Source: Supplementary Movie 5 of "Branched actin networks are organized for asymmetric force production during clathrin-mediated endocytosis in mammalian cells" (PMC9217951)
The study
The authors genome-edit human induced pluripotent stem cells (WTC10 line) so that endocytic and actin proteins carry fluorescent tags at endogenous levels, then use live and super-resolution imaging and automated tracking to study when and where actin machinery is present at clathrin-mediated endocytosis sites.

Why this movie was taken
It is the representative recording of the ADW line, made to look at N-WASP (gene WASL), a factor that promotes Arp2/3 actin nucleation. Untreated live cells, TIRF microscopy of the basal plasma membrane, one merged panel. Magenta: AP2M1-tagRFP-T, marker of the endocytic coat. Green: DNM2-tagGFP2 (dynamin2), marker of the neck and scission. Cyan: HaloTag-N-WASP labelled with JF635 ligand (one allele tagged). Overlapping colours mix, towards white where all three coincide. Channels were acquired one after another, 1 s per frame, for 4 min (printed clock 00:00 to 04:00). Scale bar 5 µm.

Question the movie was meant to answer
Where and when does N-WASP appear relative to the AP2 and dynamin2 signals at endocytic sites, if at all?

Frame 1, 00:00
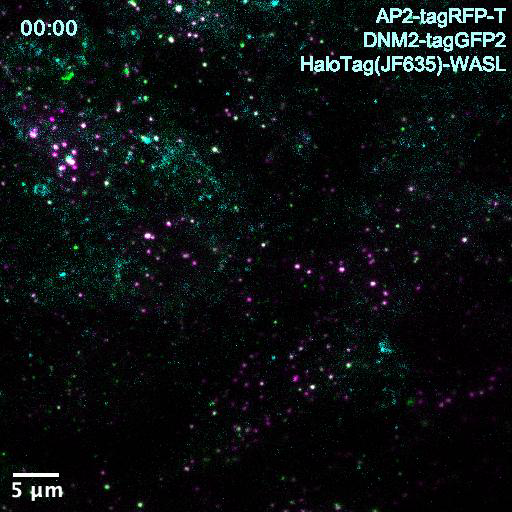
The basal membrane of these stem cells is dotted with clathrin-mediated endocytosis sites, caught at different stages because each pit runs on its own clock. AP2 links cargo and membrane lipid to clathrin as the coat assembles; dynamin2 accumulates as the bud narrows and constricts its neck until the vesicle is cut free. In other work, N-WASP, once released from autoinhibition by Cdc42, PIP2 and SH3-domain proteins, activates Arp2/3 to nucleate branched actin, which can help bend and pull in membrane against tension. The experiment asks whether endogenous N-WASP joins a pit, and whether it does so with the early coat or near scission.

At this moment many spots carry AP2 with comparatively little dynamin2, consistent with coats still growing or stalled, and others carry both strongly, probably later pits. N-WASP is clear at only about one in eight of the sites carrying both, one of them inside the crowded cluster of the upper-left cell, which may include long-lived plaques. N-WASP also forms a diffuse haze, patches and a small ring away from AP2, so part of its pool lies near the membrane outside pits. A few dynamin2 spots lack AP2, perhaps uncoated carriers or other membranes. Recruitment order cannot be read from one frame.

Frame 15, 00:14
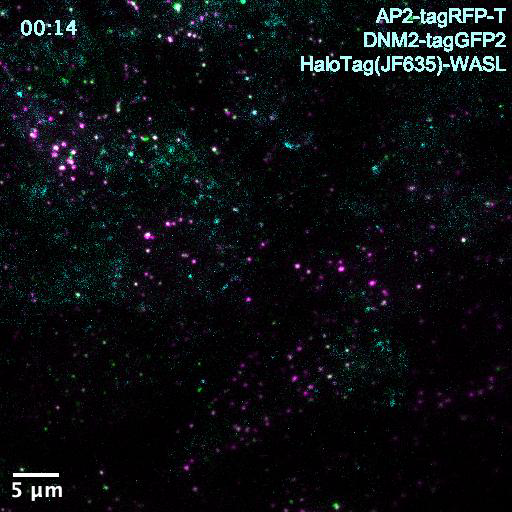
Over these 14 seconds the AP2 coats mostly hold their places while dynamin2 and N-WASP turn over around them, as expected if coats last tens of seconds and the late machinery comes and goes faster. The crowded cluster keeps most of its AP2 spots, which supports slow-growing or plaque-like coats there. Just below it, two compact sites carrying AP2 and dynamin2 fade almost completely, one looking dynamin2-rich before it goes. This fits scission and departure of the vesicle, although scission itself is not visible. A larger dynamin2 patch without AP2 fades gradually, so it is probably a different membrane structure.

N-WASP is the most changeable: its ring disperses into haze, and patches brighten and dim within seconds. Inside the cluster, its signal beside AP2 and dynamin2 weakens, leaving a small dynamin2 spot offset from the coats. This suggests brief N-WASP association with some sites, but the N-WASP signal is too noisy to establish order, and many AP2 spots show none.

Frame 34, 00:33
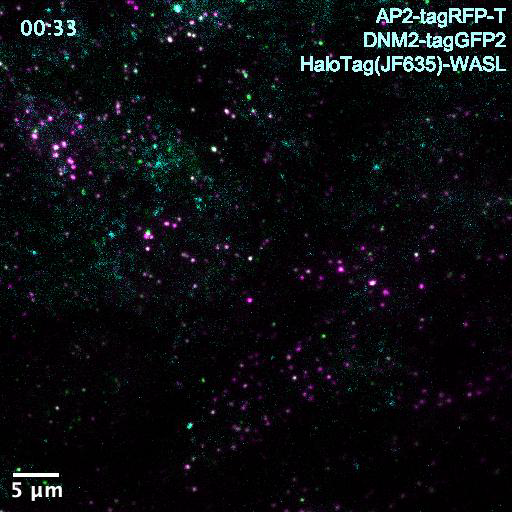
Some long-standing coats are now acquiring late machinery, which gives a partial view of order: AP2 first, dynamin2 later. Below the crowded cluster, a bright AP2 site gains a compact dynamin2 spot at its edge in the last few seconds, while AP2 remains beside it. Another coat, in the central row, turns from mostly AP2 to carrying dynamin2 as well, without detectable N-WASP. Both fit pits narrowing their necks, although dynamin2 can also come and go without scission. In the cluster, one AP2 and dynamin2 site disappears around 00:25 while its neighbours persist, so long-lived coats and productive pits may lie side by side.

N-WASP joins one pit in a readable order. Near the lower cell's row, a modest AP2 spot is present by 00:15, gains dynamin2 from about 00:23 and N-WASP from about 00:28, and N-WASP is still rising at 00:33. That order fits Arp2/3 activation during neck narrowing. A larger site at the top carries AP2, dynamin2 and N-WASP together for 20 seconds or more. Elsewhere N-WASP patches still shift, and most coats show none.

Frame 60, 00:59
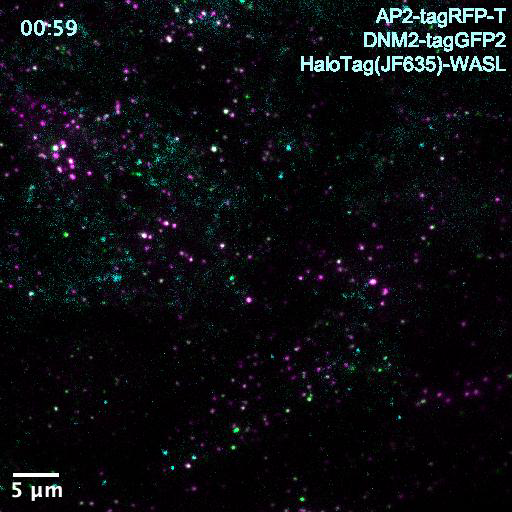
More pits reach their late stage here, and several show N-WASP just before they leave. At the edge of the crowded cluster, a bright AP2 and dynamin2 site gains a compact N-WASP pulse on one flank from about 00:48 to 00:56, strongest near 00:52, then AP2 and dynamin2 are almost gone by 00:59. The signal is confined to the pit and well above the haze, so it fits late actin nucleation followed by scission. A neighbouring coat accumulates dynamin2 over roughly 15 seconds and is still present.

Near the lower cell's row, the pit that was gaining N-WASP peaks in N-WASP around 00:35 to 00:37 and in dynamin2 around 00:41, and all three signals fade by about 00:50. Another pit in the same row repeats this, carrying N-WASP from about 00:52. The top site loses N-WASP after 00:45 but keeps AP2 and dynamin2.

Just below the cluster, the dynamin2 spot beside the bright AP2 site disappears by about 00:46 while AP2 stays. A vesicle may have budded from the edge of a larger coat, or dynamin2 may have bound and left without cutting. Some N-WASP spots near the lower cell carry little AP2 and need not be pits.

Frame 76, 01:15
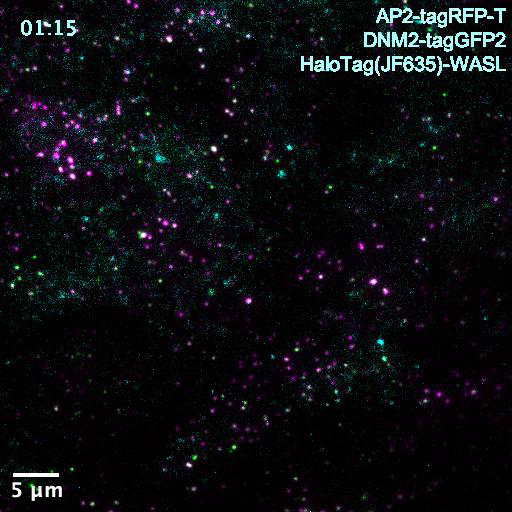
Dynamin2 is completing its late-stage visit at some pits and starting it at others. In the crowded cluster, the coat that had been gaining dynamin2 stays doubly marked for about ten more seconds, then the spot drops out around 01:12 while adjacent AP2 coats remain. This fits a vesicle leaving from among longer-lived coats. In the central row, a bright coat gains dynamin2 at one edge from about 01:04 and keeps both proteins at 01:15, perhaps because its neck is still narrowing or a second bud is forming beside it.

N-WASP marks neither event, but it does mark others. At the left margin of the upper-left cell, an AP2 and dynamin2 pit carries N-WASP on one side from about 01:04 to 01:10, and its dynamin2 then drops. In the lower cell, a smaller pit holds N-WASP with dynamin2 from about 01:04 onward. Away from coats, haze beside the cluster condenses into a patch around 01:10 to 01:12 and remains at 01:15; this could reflect local actin activation at the cortex, though actin is not labelled. Two N-WASP spots further right persist with weak AP2. Dynamin2 also gathers near the same cell's lower edge with little AP2, so it may be acting on other membranes there.

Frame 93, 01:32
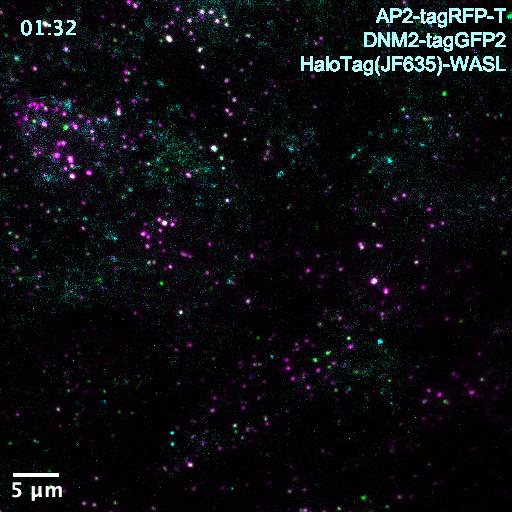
Dynamin2 moves on from one pit to the next here, again late relative to AP2. In the central row, the coat doubly marked at 01:15 loses most of its dynamin2 by about 01:27 but keeps AP2, so a bud may have left the edge of a larger coat, or dynamin2 may have come off without cutting. A neighbouring coat then picks up dynamin2 and is strongly doubly marked by 01:32. In the crowded cluster, dynamin2 builds from about 01:20 at an AP2 site and outlasts much of its AP2, as expected if adaptors are lost while the neck is being constricted.

N-WASP is at best weak at this cluster site, around 01:27 and amid haze. An isolated site to the cluster's right carries AP2 and dynamin2 throughout without N-WASP, so its long life is that of a stable coat. In the lower cell, by contrast, a pit holds N-WASP with dynamin2 until about 01:20 and has faded by 01:26. The N-WASP patch beside the cluster stays bright to 01:21, then fluctuates and loosens by about 01:30. Such variation without AP2 suggests cortical activity, probably independent of pits.

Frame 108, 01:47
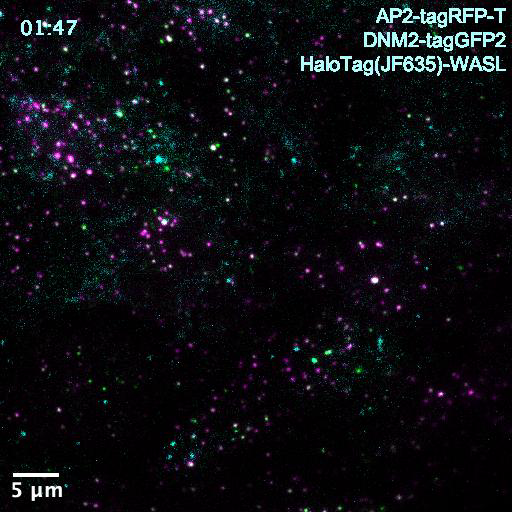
Dynamin2 finishes at one pit and builds at others, again following AP2, and N-WASP joins some of them. In the cluster, the dynamin2 spot that had outlasted much of its AP2 disappears by about 01:40, a visit of roughly 20 seconds that fits scission. Just right of the cluster, an AP2 site that took on dynamin2 around 01:28 to 01:32 gains weak N-WASP from about 01:36 and still carries all three at 01:47, probably a pit constricting its neck with some actin support. Next to the isolated long-lived site, a small AP2 and dynamin2 pit shows a compact N-WASP pulse from about 01:33 to 01:40, after which its AP2 and dynamin2 decline. A bright coat above the lower cell's row carries strong dynamin2 while its AP2 persists, without N-WASP.

N-WASP also regathers beside the cluster, compact by 01:34, broader around 01:40, dimmer at 01:44 and bright again at 01:47. Small dynamin2 spots flank it with little AP2, so a shared non-coated structure or actin-rich membrane is possible. A pit above the patch does carry N-WASP and dynamin2 from about 01:40, so patch and pit activity lie close together here.

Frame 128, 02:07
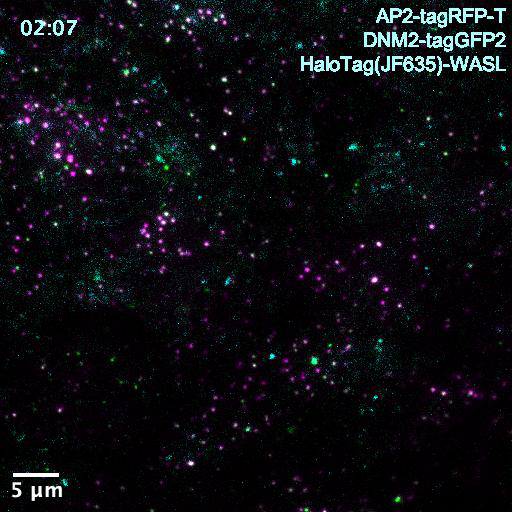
Dynamin2 makes further late visits to pits, and N-WASP accompanies several of them. The site just right of the crowded cluster keeps N-WASP with dynamin2 until about 01:55, then loses both by about 02:00, with AP2 fading alongside. Dynamin2 was there for roughly half a minute, and the joint ending fits neck constriction and scission with actin assembly under way. At the cluster's lower edge, a small AP2 site between larger coats turns dynamin2-rich from about 01:50, is strongest near 01:57, and bears a brief N-WASP signal on one flank from about 01:51 to 01:57. In the small group of coats below, the brightest site loses dynamin2 after about 02:00 but keeps AP2, without N-WASP: either a bud left a larger coat or dynamin2 came off without cutting. At the lower cell's margin, another pit carries N-WASP around 02:00 to 02:05 as its dynamin2 peaks.

N-WASP beside the cluster keeps fluctuating, compact, then spread, then weaker by 02:04, while a dynamin2 spot at its edge holds its place with little AP2. In the lower cell, a structure rich in both dynamin2 and N-WASP, with weak AP2, lasts the whole interval, too long for a typical scission event and perhaps actin-associated membrane.

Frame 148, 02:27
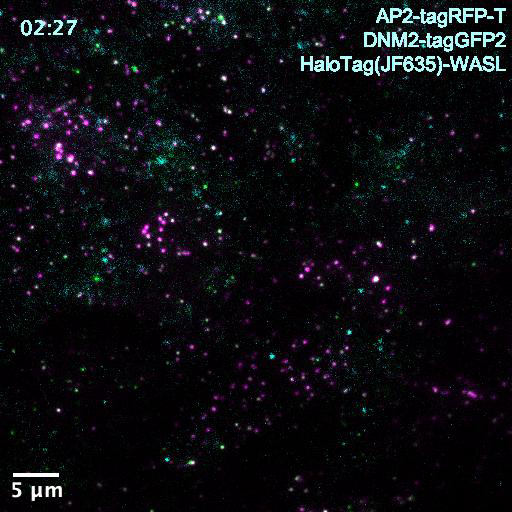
Dynamin2 continues its late visits to pits while the larger N-WASP assemblies stay elsewhere. At the crowded cluster's lower edge, a bright AP2 site already carrying dynamin2 gains more until about 02:14 to 02:20, then begins to lose it while AP2 stays steady and no N-WASP appears. Such a gradual rise and fall on a lasting coat could be a bud leaving a plaque, or dynamin2 coming off without cutting. In the lower cell, a bright coat shifts toward dynamin2 by 02:27, probably as its neck narrows; a compact N-WASP spot lies over 2 µm away, too far to belong to that pit.

The N-WASP patch beside the cluster brightens near 02:14 and 02:20, then spreads and weakens. Its neighbouring dynamin2 spot fades from about 02:10 and is gone by about 02:18, so the two are not tightly coupled. Another N-WASP spot in the lower cell persists throughout with little AP2, unlike a brief pit-linked burst.

The lower cell's structure that combined dynamin2 and N-WASP loses N-WASP from about 02:13 and largely breaks up by 02:20, so even this assembly is transient.

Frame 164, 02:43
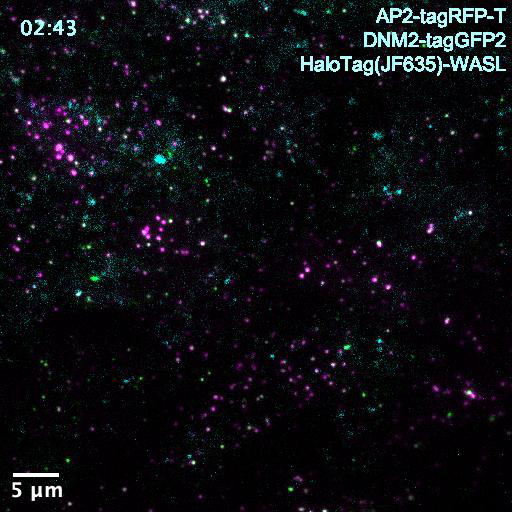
N-WASP makes its strongest assembly so far away from AP2, while some pits show only a short pulse of it. The N-WASP patch beside the cluster spreads and dims near 02:35, then condenses within about eight seconds into a bright, compact focus. It has no matching AP2, so it is probably a local cortical or membrane actin-nucleation site, although actin is unlabelled. At the lower left of the same cell, by contrast, an AP2 and dynamin2 pit gains a compact N-WASP signal for only a few seconds, around 02:34 to 02:37, and most of its dynamin2 then leaves, which fits actin nucleation close to scission.

At the crowded cluster's lower edge, a bright AP2 site that already carried dynamin2 is richest in it around 02:36 and has lost about a third by 02:43 with AP2 unchanged, behaving like a long-lived coat. A smaller site beside it loses much of its signal by about 02:40 to 02:43. At the far right, an elongated AP2 coat gains dynamin2 by 02:43, perhaps as a bud forms on part of a long-lived coat.

The lower cell's N-WASP spot dims around 02:38 but keeps its place, as part of a fluctuation.

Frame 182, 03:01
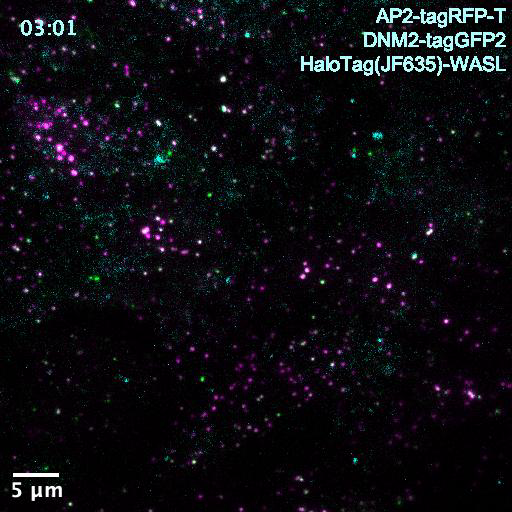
Pits are again bringing in dynamin2 late, and one gives a good case for N-WASP joining with it. A coat in the central row carries mostly AP2 at 02:43, gains dynamin2 from about 02:46 and N-WASP from about 02:53. By 03:01 it carries all three, with AP2 down by only about a fifth. That order, coat then dynamin2 then N-WASP, fits Arp2/3 activation during neck narrowing. Near the right margin, a smaller AP2 and dynamin2 pit shows N-WASP for only about four seconds, around 02:50 to 02:53, and its coat then fades.

Right of the crowded cluster, another AP2 coat takes on dynamin2 from about 02:50 and brightens to 03:01, so its neck is probably narrowing now. N-WASP has not reached it.

The compact N-WASP focus beside the cluster loosens within a few seconds and weakens by 03:01 without matching AP2. A new dynamin2 spot has formed at its border since about 02:42, about 1.5 µm from the one that left earlier, and N-WASP reaches it around 02:48 to 02:55. The two may share an uncoated membrane structure.

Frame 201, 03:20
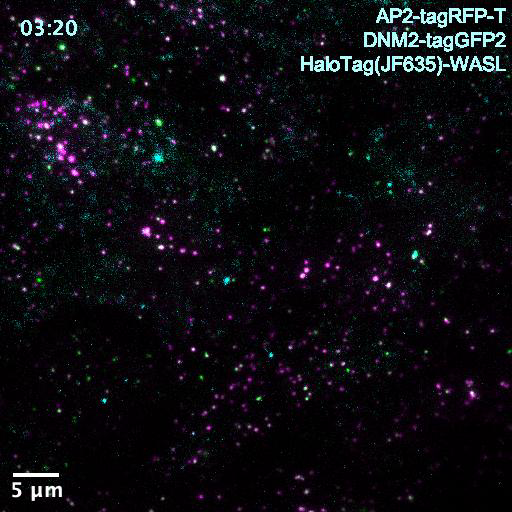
N-WASP reaches a pit whose whole late stage is in view. Right of the crowded cluster, the doubly marked pit has no N-WASP until about 03:10, when a compact pulse appears on one side and lasts about six seconds, strongest near 03:12 to 03:14. AP2 drops by about a third in the same seconds and dynamin2 stays high to 03:20. Actin nucleation while the coat begins to shrink and the neck is being constricted would explain this order. At the cluster's right margin, another pit carries N-WASP with dynamin2 until about 03:13 and has lost most of its signal by 03:18.

The central-row site behaves differently. It keeps more than half of its AP2 at 03:20, while N-WASP and dynamin2 stay for over 25 seconds and shift to one side of the coat. Prolonged actin assembly at a stalled pit is possible, or a separate structure beside it.

Among the coats below, dynamin2 comes and goes without obvious N-WASP. N-WASP beside the cluster re-condenses at 03:10 and stays, fluctuating, although its dynamin2 neighbour has faded. The elongated N-WASP focus near the middle strengthens, with only faint dynamin2 and AP2 beside it.

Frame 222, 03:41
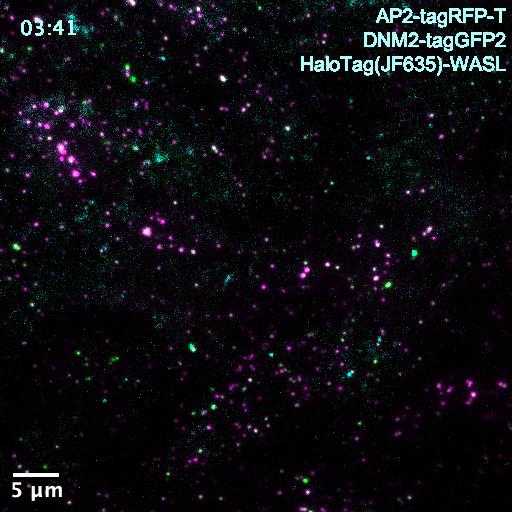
N-WASP joins several pits as they finish, and at one it moves away from the coat. Inside the crowded cluster, a pit with AP2 and some N-WASP gains dynamin2 to about 03:32, N-WASP then peaks around 03:36 to 03:38, and all three are nearly gone by 03:41. That fits brief actin nucleation around scission. In the lower cell, a bright AP2 and dynamin2 coat gains N-WASP from about 03:30, and from about 03:36 the N-WASP signal, with some dynamin2, stretches off to one side while AP2 stays behind. Actin assembly could be pushing a new vesicle or tubule away, though no vesicle is resolved. A central-row pit shifts from double marking to mostly dynamin2 with little or no N-WASP, so a clear N-WASP visit is not seen at every pit.

At the longer-lived central-row site, AP2 is now down to about a third of its peak, while N-WASP and dynamin2 persist some 0.5 µm to one side, nearly 50 seconds after N-WASP arrived. That is long for one scission event; it may be a stalled pit or an adjoining uncoated structure.

Away from coats, the N-WASP focus beside the cluster loosens and partly regathers, and the streak-shaped middle focus weakens but stays.

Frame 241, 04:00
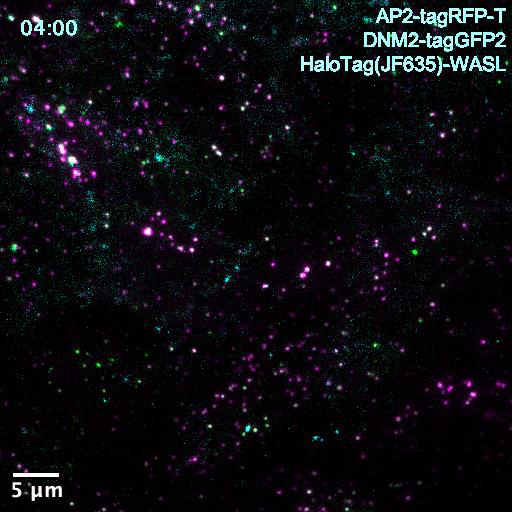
Pits finish and start their late stage right up to the end, and dynamin2 again follows AP2. The central-row pit that had become mostly dynamin2 has little left by 03:50, consistent with scission. In the lower cell, the N-WASP and dynamin2 that were leaving a bright coat travel about 1 µm from it and disappear by about 03:52, while the AP2 coat stays. That looks like an actin-driven carrier leaving a persistent coat, though cargo is unlabelled. At the crowded cluster's lower edge, two long-lived coats take on dynamin2 from about 03:50, and one is strongly doubly marked at 04:00, so even plaque-like coats may start new buds.

A site higher in the cluster gains dynamin2 and weak N-WASP from about 03:42 and keeps both with its AP2 to the end, so N-WASP does not always mean rapid departure. The prolonged central-row site loses N-WASP by about 03:53. In the lower cell, N-WASP condenses in the last seconds beside small dynamin2 spots; its fate is unseen. The focus beside the cluster disperses and re-forms by 03:50 without AP2.

Across four minutes, AP2-then-dynamin2 is the clear sequence. N-WASP joins a minority of pits, late and together with dynamin2, while most of its visible bursts lie outside coats.

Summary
Clathrin-mediated endocytosis runs asynchronously across the basal membrane. AP2 first gathers cargo and clathrin into a coat, and dynamin2 then accumulates as the neck narrows. N-WASP can activate Arp2/3 to build branched actin, known from other work to help bend membrane against tension.

Many AP2 spots carried comparatively little dynamin2. Averaged over about 700 sites that lost their AP2 soon afterwards, AP2 reached half its maximum about ten seconds before dynamin2 did. The joint fall of both fits scission, although scission itself is not visible. Other coats lost dynamin2 but kept AP2 (00:46, 01:27, 02:43), so either a bud left a larger coat or dynamin2 came off without cutting.

N-WASP stayed partly diffuse, formed long-lived foci without matching AP2, most strongly near 02:45 beside the cluster, and made short pulses at pits. Clear examples are the cluster edge at 00:52, the lower cell at 00:35, right of the cluster at 03:12 and inside the cluster at 03:36 to 03:38.

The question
The movie answers this for the site average. The three signals can be separated from the merge except where it saturates. At completing sites N-WASP is near background 30 seconds before the dynamin2 peak, climbs over the last ten seconds, peaks within about a second of dynamin2 and is nearly gone ten seconds later. About a quarter of these sites carry a clear pulse, against about 7% at displaced positions nearby. Coats that keep their AP2 show no average rise, and the same measurement in cells without the third label finds almost none. N-WASP therefore arrives late, with dynamin2, and I saw no average N-WASP on young coats. In 3T3 fibroblasts and other tagged cells N-WASP likewise groups with dynamin [PMC3062526]. The N-WASP spot often sits to one side of the coat, by roughly 0.1 µm, as reported for this protein by super-resolution [PMC12956820], though that is near the limit here. Not every case is brief: the central-row site held N-WASP from 02:53 to about 03:50. With one allele tagged and saturated bright sites, a quarter is not a true frequency.

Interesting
N-WASP foci persist, fluctuating, at nearly the same places with little AP2: beside the cluster from about 01:06, near the middle from about 01:00, both to the end, and in the lower cell from about 02:00 to 03:50. Only about a third of N-WASP bursts overlap AP2, though that is three times chance. The foci could mark adhesions, protrusions or other actin-assembly sites. I am confident of the persistence, not the identity. Labelling Arp2/3, actin and paxillin, and inhibiting Arp2/3, would test this.

In the lower cell from 03:36 to 03:50, N-WASP and dynamin2 travel about 1 µm away from an AP2 coat that stays. This may be a vesicle or tubule driven off by actin. I am confident of the movement, not the cargo. A pulsed-pH cargo assay with labelled actin would decide.

Some coats appear to host repeated dynamin2 visits while keeping AP2, especially in the cluster, mostly without N-WASP. They may be plaques that release several vesicles, or sites of failed scission. I am moderately sure of the repeated visits, but not that vesicles leave. Correlative electron microscopy would show coat shape.

